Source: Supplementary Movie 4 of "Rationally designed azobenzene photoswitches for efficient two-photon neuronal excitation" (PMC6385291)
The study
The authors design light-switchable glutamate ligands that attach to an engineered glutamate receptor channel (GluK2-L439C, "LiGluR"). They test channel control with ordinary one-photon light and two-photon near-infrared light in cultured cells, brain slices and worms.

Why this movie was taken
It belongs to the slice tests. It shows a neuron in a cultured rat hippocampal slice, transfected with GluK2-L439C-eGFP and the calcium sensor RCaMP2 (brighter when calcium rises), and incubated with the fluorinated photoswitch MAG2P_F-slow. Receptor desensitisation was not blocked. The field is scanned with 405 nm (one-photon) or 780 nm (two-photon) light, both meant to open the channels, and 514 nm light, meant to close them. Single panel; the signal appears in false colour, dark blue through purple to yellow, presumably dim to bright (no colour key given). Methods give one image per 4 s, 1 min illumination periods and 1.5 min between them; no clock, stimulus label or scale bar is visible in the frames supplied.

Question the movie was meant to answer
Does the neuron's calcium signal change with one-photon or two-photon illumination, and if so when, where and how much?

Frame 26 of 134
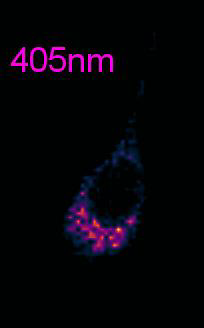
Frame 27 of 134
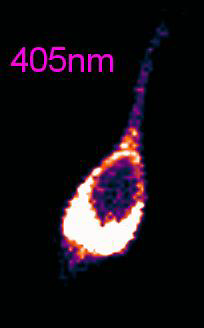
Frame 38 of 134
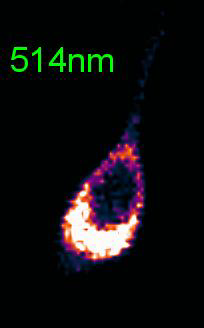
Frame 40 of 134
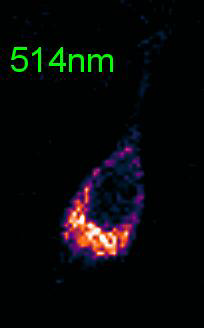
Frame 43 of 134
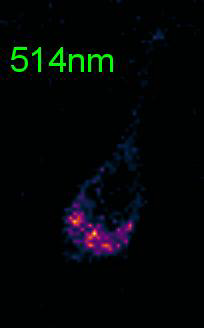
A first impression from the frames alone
Light-driven calcium rise is delayed and abrupt at both wavelengths, as if a slow build-up crosses a threshold. Seen: under 405 nm the neuron stays near rest in the first labelled images (frames 23-26, with a small basal rise), then goes off-scale within one image at frame 27. Under 780 nm it stays quiet through frame 89 and makes its full jump only by frame 92. Established: GluK2 normally desensitises within milliseconds of binding glutamate, and desensitisation was not blocked, so a delay of many seconds is not what direct receptor calcium entry predicts. Inference: cis-photoswitch accumulates, or leftover steady LiGluR current slowly depolarises the cell, until spikes or voltage-gated calcium channels produce the signal. RCaMP2 would then report cell excitability more than receptor opening, so delay could measure photoswitch efficiency better than amplitude. A network burst triggered by light is an alternative.

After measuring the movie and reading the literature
Neuron's calcium jump lags the light
In this one brain-slice neuron the calcium signal stays near rest for several images after the light is labelled on and then leaps to off-scale within one image, which may be a burst of electrical activity, but no test of that was made, the paper already plots this trace, and the cause of the delay cannot be told from it.

The tests that would decide the cause (voltage recording, channel and synaptic blockers, a power series) were not done and cannot be done on this movie. The only other slice neuron available, carrying a different switch, responds in the first 405 nm image, so the delay recurs in 0 of 1.

What is seen is solid for one cell: 2 of 2 light trials are delayed and abrupt. Under 405 nm, labelled from frame 23, the neuron stays near rest, rises slightly at 25-26 and goes off scale at 27. Under 780 nm, labelled from 83, it is flat to 89, gives a partial event at 90, falls back at 91 and jumps at 92. Display clipping does not make the jump abrupt: in an unclipped nuclear region about 80% of the 405 rise happens in one 4 s interval, and the paper's Fig. 6c is equally steep. The cell also shows a bump one image before the 405 label (z = 18.7), and the 780 response collapses while the light is still labelled on.

Abrupt events, a partial event before a full one, and an early end suggest bursts in an excitable cell. Among 31 large HEK region-trials none makes 70% of its rise in one image. But 11 of those 31 are delayed as well, and HEK cells do not normally fire, so the delay by itself does not point to a spike threshold. It could equally reflect slow photoswitching or calcium build-up. Against slow photoswitching stand a 0.26 s activation time constant in HEK cells and the flat trace before frame 90. Network activity is another possible timer: bath magnesium is 0.2 mM. Cells without the receptor stay flat (n = 3 and 4), so the receptor is needed, but that does not say when a burst starts. Label and figure disagree by 1-1.5 images at 405 nm, leaving a delay of about 10-16 s; this cannot explain 28-36 s at 780 nm.

The paper plots this trace in Fig. 6c; its text discusses amplitude only. LiGluR-driven firing is established, and a 0.74 s light-to-spike delay has been reported and discussed. What remains is a caution for this cell: if the readout is thresholded, similar one- and two-photon amplitudes need not mean equal receptor activation. With one trial per wavelength in fixed order, that is untested.

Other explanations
1. Network burst timing in a hyperexcitable slice (about 0.25 as what sets the delay). For: 0.2 mM Mg and 3 mM Ca, bump before the light, early end under 780. Against: cells without the receptor were flat (Supp. Fig. 14, n = 3 MAG and 4 MAG2P_Fslow); no large event in frames 53-82 or from 113 (robust z at most 3.7 and 7.1), though that 7.1 is not nothing. No synaptic blocker tested.
2. Label and real light out of register (about 0.15 for much of the 405 delay, <0.1 for 780). For: 1-1.5 image disagreement with the figure, haze returning at 40, mean traces in Fig. 6d,e rising before their bars. Against: a shift removing the 405 delay would move its decay (from about 36) well before the end of illumination; offset steps fall exactly at 23 and 83. No laser record supplied.
3. Direct receptor calcium entry with slow calcium build-up and clipped display (about 0.15). For: delayed, gradual HEK rises. Against: the unclipped nucleus region and Fig. 6c are abrupt.
4. Receptor occupancy altering desensitisation: a recalled lead; the paper could not be opened. Untested.
5. Focus shift or light bleed-through (<0.05): outline unchanged, rise delayed.

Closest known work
PMC6385291 (source, opened): plots this trace; delay not discussed.
Nearest other paper, PMC3604637 (passages opened): LiGluR-MAG hippocampal neurons with concanavalin A; first action potential 0.74 +/- 0.09 s (n = 4) after 380 nm onset, called a delay and put down to slow calcium build-up or polysynaptic links. Same: delayed spiking output after LiGluR light. Differs: sub-second, recorded in a connected neuron, desensitisation and voltage-gated calcium channels blocked.
PMC4735401 (passages opened): LiGluR light depolarises neurons and drives firing; fast desensitisation is retained; weaker light slows activation. No slice calcium delay.
PMC13047687 (passages opened): two-photon switch on endogenous receptors; most calcium responses synchronous with light. Contrasts.
PMC8167095 (not opened; abstract only): Mg-free medium induces synchronised calcium transients.
PMC4096865, PMC4041372: could not be opened.
Left as new: only that a delay of tens of seconds in one plotted trace has gone undiscussed.

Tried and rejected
Matching the false colour to standard look-up tables (none fitted; brightness used only as an ordered scale). Reading the baseline steps at 23 and 83 as calcium (largely offset). Worm movies as controls (display scale changes). Delay as a mark of excitability: rejected, since 11 of 31 large HEK region-trials are also delayed. A pre-jump ramp under 780 nm: not found, by a measure that does detect the rises at 22 and 25-26.

